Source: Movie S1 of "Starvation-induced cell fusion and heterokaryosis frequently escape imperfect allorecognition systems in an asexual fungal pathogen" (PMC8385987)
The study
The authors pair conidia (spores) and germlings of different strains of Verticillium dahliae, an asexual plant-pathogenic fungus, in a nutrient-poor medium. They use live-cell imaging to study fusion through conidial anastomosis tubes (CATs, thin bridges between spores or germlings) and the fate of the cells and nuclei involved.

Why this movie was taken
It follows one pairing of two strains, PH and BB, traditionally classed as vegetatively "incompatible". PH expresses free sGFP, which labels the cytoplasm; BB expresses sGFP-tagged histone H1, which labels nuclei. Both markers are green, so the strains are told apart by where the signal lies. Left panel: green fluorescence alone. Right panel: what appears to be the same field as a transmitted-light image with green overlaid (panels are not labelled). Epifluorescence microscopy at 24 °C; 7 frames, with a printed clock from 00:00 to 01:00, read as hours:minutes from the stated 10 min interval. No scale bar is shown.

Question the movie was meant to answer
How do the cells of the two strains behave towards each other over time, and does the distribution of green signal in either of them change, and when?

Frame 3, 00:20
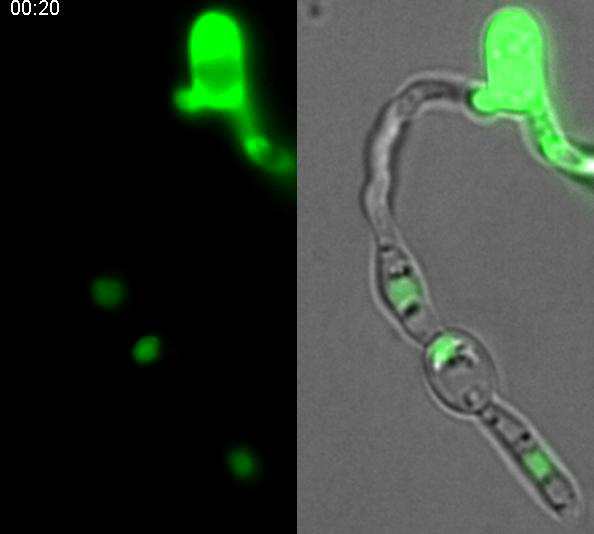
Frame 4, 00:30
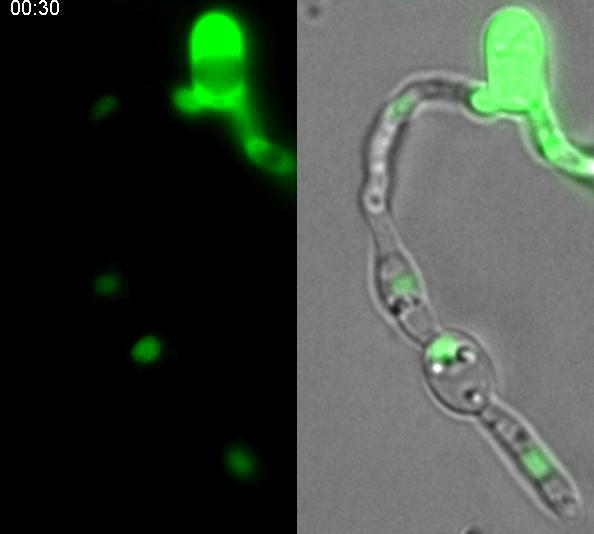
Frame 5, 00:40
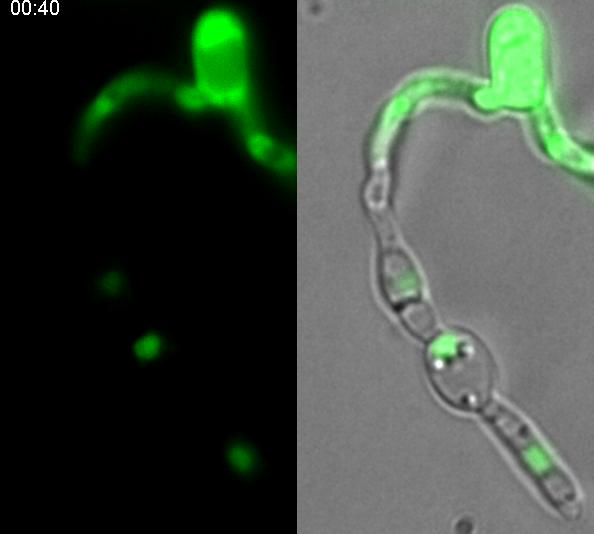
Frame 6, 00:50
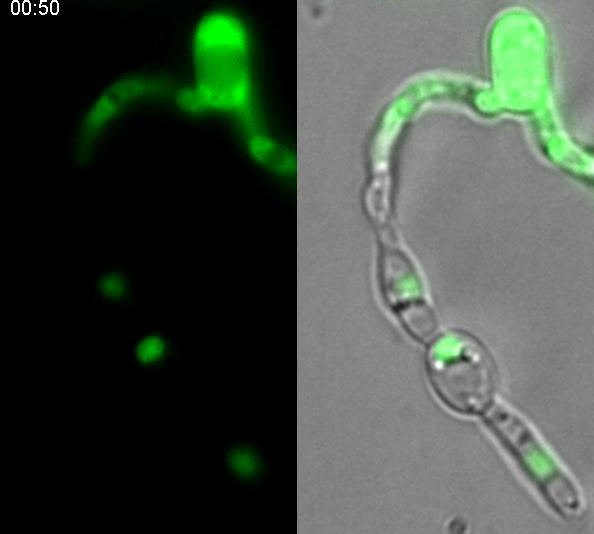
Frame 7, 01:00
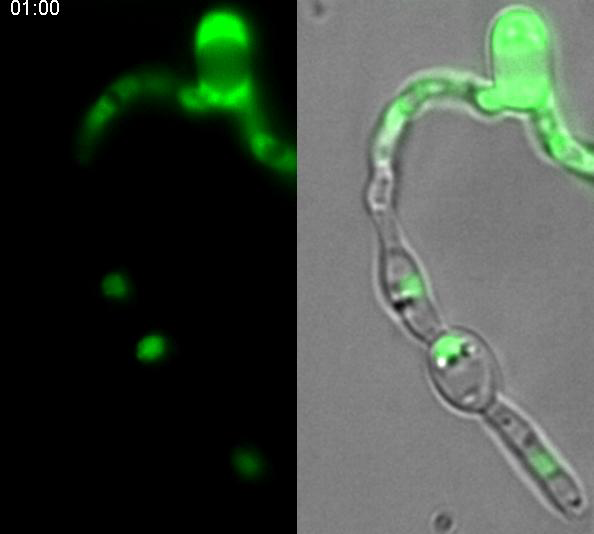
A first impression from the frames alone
The barrier that confines mixing appears before the fusion pore opens. Seen: the cross-band is visible at 00:30, while BB's tube still lacks PH sGFP. At 00:40 sGFP fills the tube only to this band and stays there through 01:00. Established: free sGFP diffuses within minutes at most, and septal pores in filamentous fungi can be closed. Inference: a septum made after the tube's nuclear division was already there, and its pore was shut at or soon after fusion. Only a one-nucleus tip compartment was then exposed to the 'incompatible' partner. Containment would come from the normal cell cycle as well as from any reaction after fusion, so the order of septation and fusion could decide how much of a colony is put at risk.

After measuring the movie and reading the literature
Cross-wall precedes fusion and limits cytoplasm mixing
In two filmed fusions between two strains of a plant-pathogenic fungus, the marker entering from one strain stopped at a band or cross-wall already visible before any marker had crossed, though whether its pore was already closed was not tested.

What could not be tested comes first: whether the septal pore was already shut before fusion, whether septation order changes how much is mixed, and whether a compatible pair looks the same. No movie here allows it.

A fusion bridge (CAT) from a BB germling reaches a PH conidium at 20 min. PH's free sGFP enters between 30 and 40 min but fills only the outer compartment. The first reader proposed that the barrier was there before the pore opened.

That order is seen in 2 of 2 events. In Movie S1 a cross-band is the most prominent peak in the tube at 30 min and stays within a pixel to 60 min. The tube cytoplasm shows no sGFP at 30 min. Afterwards sGFP ends in a step at the band: 10-13 grey levels expected just beyond, 0 observed. In Movie S2, with a wall stain, the BB septum is present from 0 min. Entry occurs between 40 and 50 min (conidium 36 to 214), and the far side does not rise (10.6 to 8.9). The septum's stain thickens only later (97, then 142 and 208).

Several results count against a wider claim. The band's apparent birth between 20 and 30 min is no larger than the focus-related change at 24% of positions, so it cannot be dated. The leading nucleus halves as a tube nucleus appears, which suggests mitosis, but it regains signal later and an undivided nucleus also varies. A small step just past BB's septum in S2 may be blur or a brief leak. PH's own septum holds at the moment of fusion (far side 181 to 192), yet that side then slowly declines. The S1 band is an inferred septum, as no stain was used.

The source paper says death stays within the fused compartments and that surrounding septa thicken, and its scheme draws septa beforehand; it does not order septum, pore opening and block. Fig. S1a is consistent but shows no wall; Fig. 6 does not address it. The group's earlier paper already reported sGFP held temporarily at CAT septa, in self and same-group pairs. An incompatibility-specific cause is therefore unnecessary.

This is a new case of known behaviour. Its modest addition is an 'incompatible' pair in which the barrier is visible before entry (2 of 2) and blocks before chitin thickening (1 of 1). The idea that septation timing decides a colony's risk remains a proposal.

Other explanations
1) Pre-made septum whose pore is plugged in response to fusion or nonself within 10 min. Seen for: nothing direct. Against: nothing direct; untestable at 10 min steps. About 0.4. 2) Septum BUILT in response to fusion. Against: stained from 0 min in S2, band visible before entry in S1. In S1 the band could still be a response to contact (20 min). About 0.07. 3) Vacuole-like body behind the band (s~150-180; peaks at s=153-183) blocks flow. Against: the sGFP edge lies at the band, and cytoplasm beyond the body is dark too, which a body alone would need to seal completely. About 0.06. 4) Slow or faint leak. For: small step just past BB's septum and slow decline on PH's far side in S2, clipped display in S1. Against: BB far side does not rise in S2. About 0.25 as a partial leak. 5) Focus artefact. Explains the apparent APPEARANCE of the band at 30 min as well as new septation does. Does not explain the fixed sGFP step. About 0.05 for the barrier. 6) Pore open before 30 min without flow. Against: no sGFP in the tube at 30 min; published flow is a sudden burst 20-30 min after contact (PMC8139932). About 0.07. Rivals overlap, so figures do not sum to 1.

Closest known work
Nearest: PMC8139932 (opened; its figure not seen). Same group and species. Series begins at contact without membrane merger, a CAT septum is marked, sGFP bursts across 20-30 min after contact, and 'temporary restriction of cytoplasmic flow within the CATs or the recipient young hyphae, at the septae' was seen often. Same: a CAT septum holds back sGFP after fusion. Differs: self and Cf.38 pairings, restriction called temporary. It shows an incompatibility-specific cause is not needed. What is left as new: an example in an 'incompatible' pair, with band before entry in 2 of 2 events and block before chitin thickening in 1 of 1. PMC7762394 (opened): BB x Ls.17 death confined to the fused cell in 8 of 8 delta-hex1 fusions, surrounding septa gain chitin, proposed to seal; Hex1 not needed. Differs: sealing attributed to thickening, sGFP block not timed. PMC3271119 (opened for 'sept' only, a check: only a reference title matched): Colletotrichum CATs, incompatibility suppressed. PMC5811552 (opened, no match). PMC2695808, PMC5519613 (not opened) and PMC5656841 (not opened): closure or plugging of septa.

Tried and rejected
Gradient tail as the sGFP edge: rejected by extrapolation. Drift: shifts <=5 px, corrected. Band APPEARING at 30 min as a dated event: dropped, because 23.7% of positions jump as much. Septum in S2 as a post-fusion product: rejected, stained from 0 min. Thickening as cause of the initial block in S2: rejected. Both-partner barrier: weakened, since PH's far side declines after fusion. S3 and S4 as self controls: unusable. Searches for septation timing as a limit on mixing: nothing closer than PMC8139932.

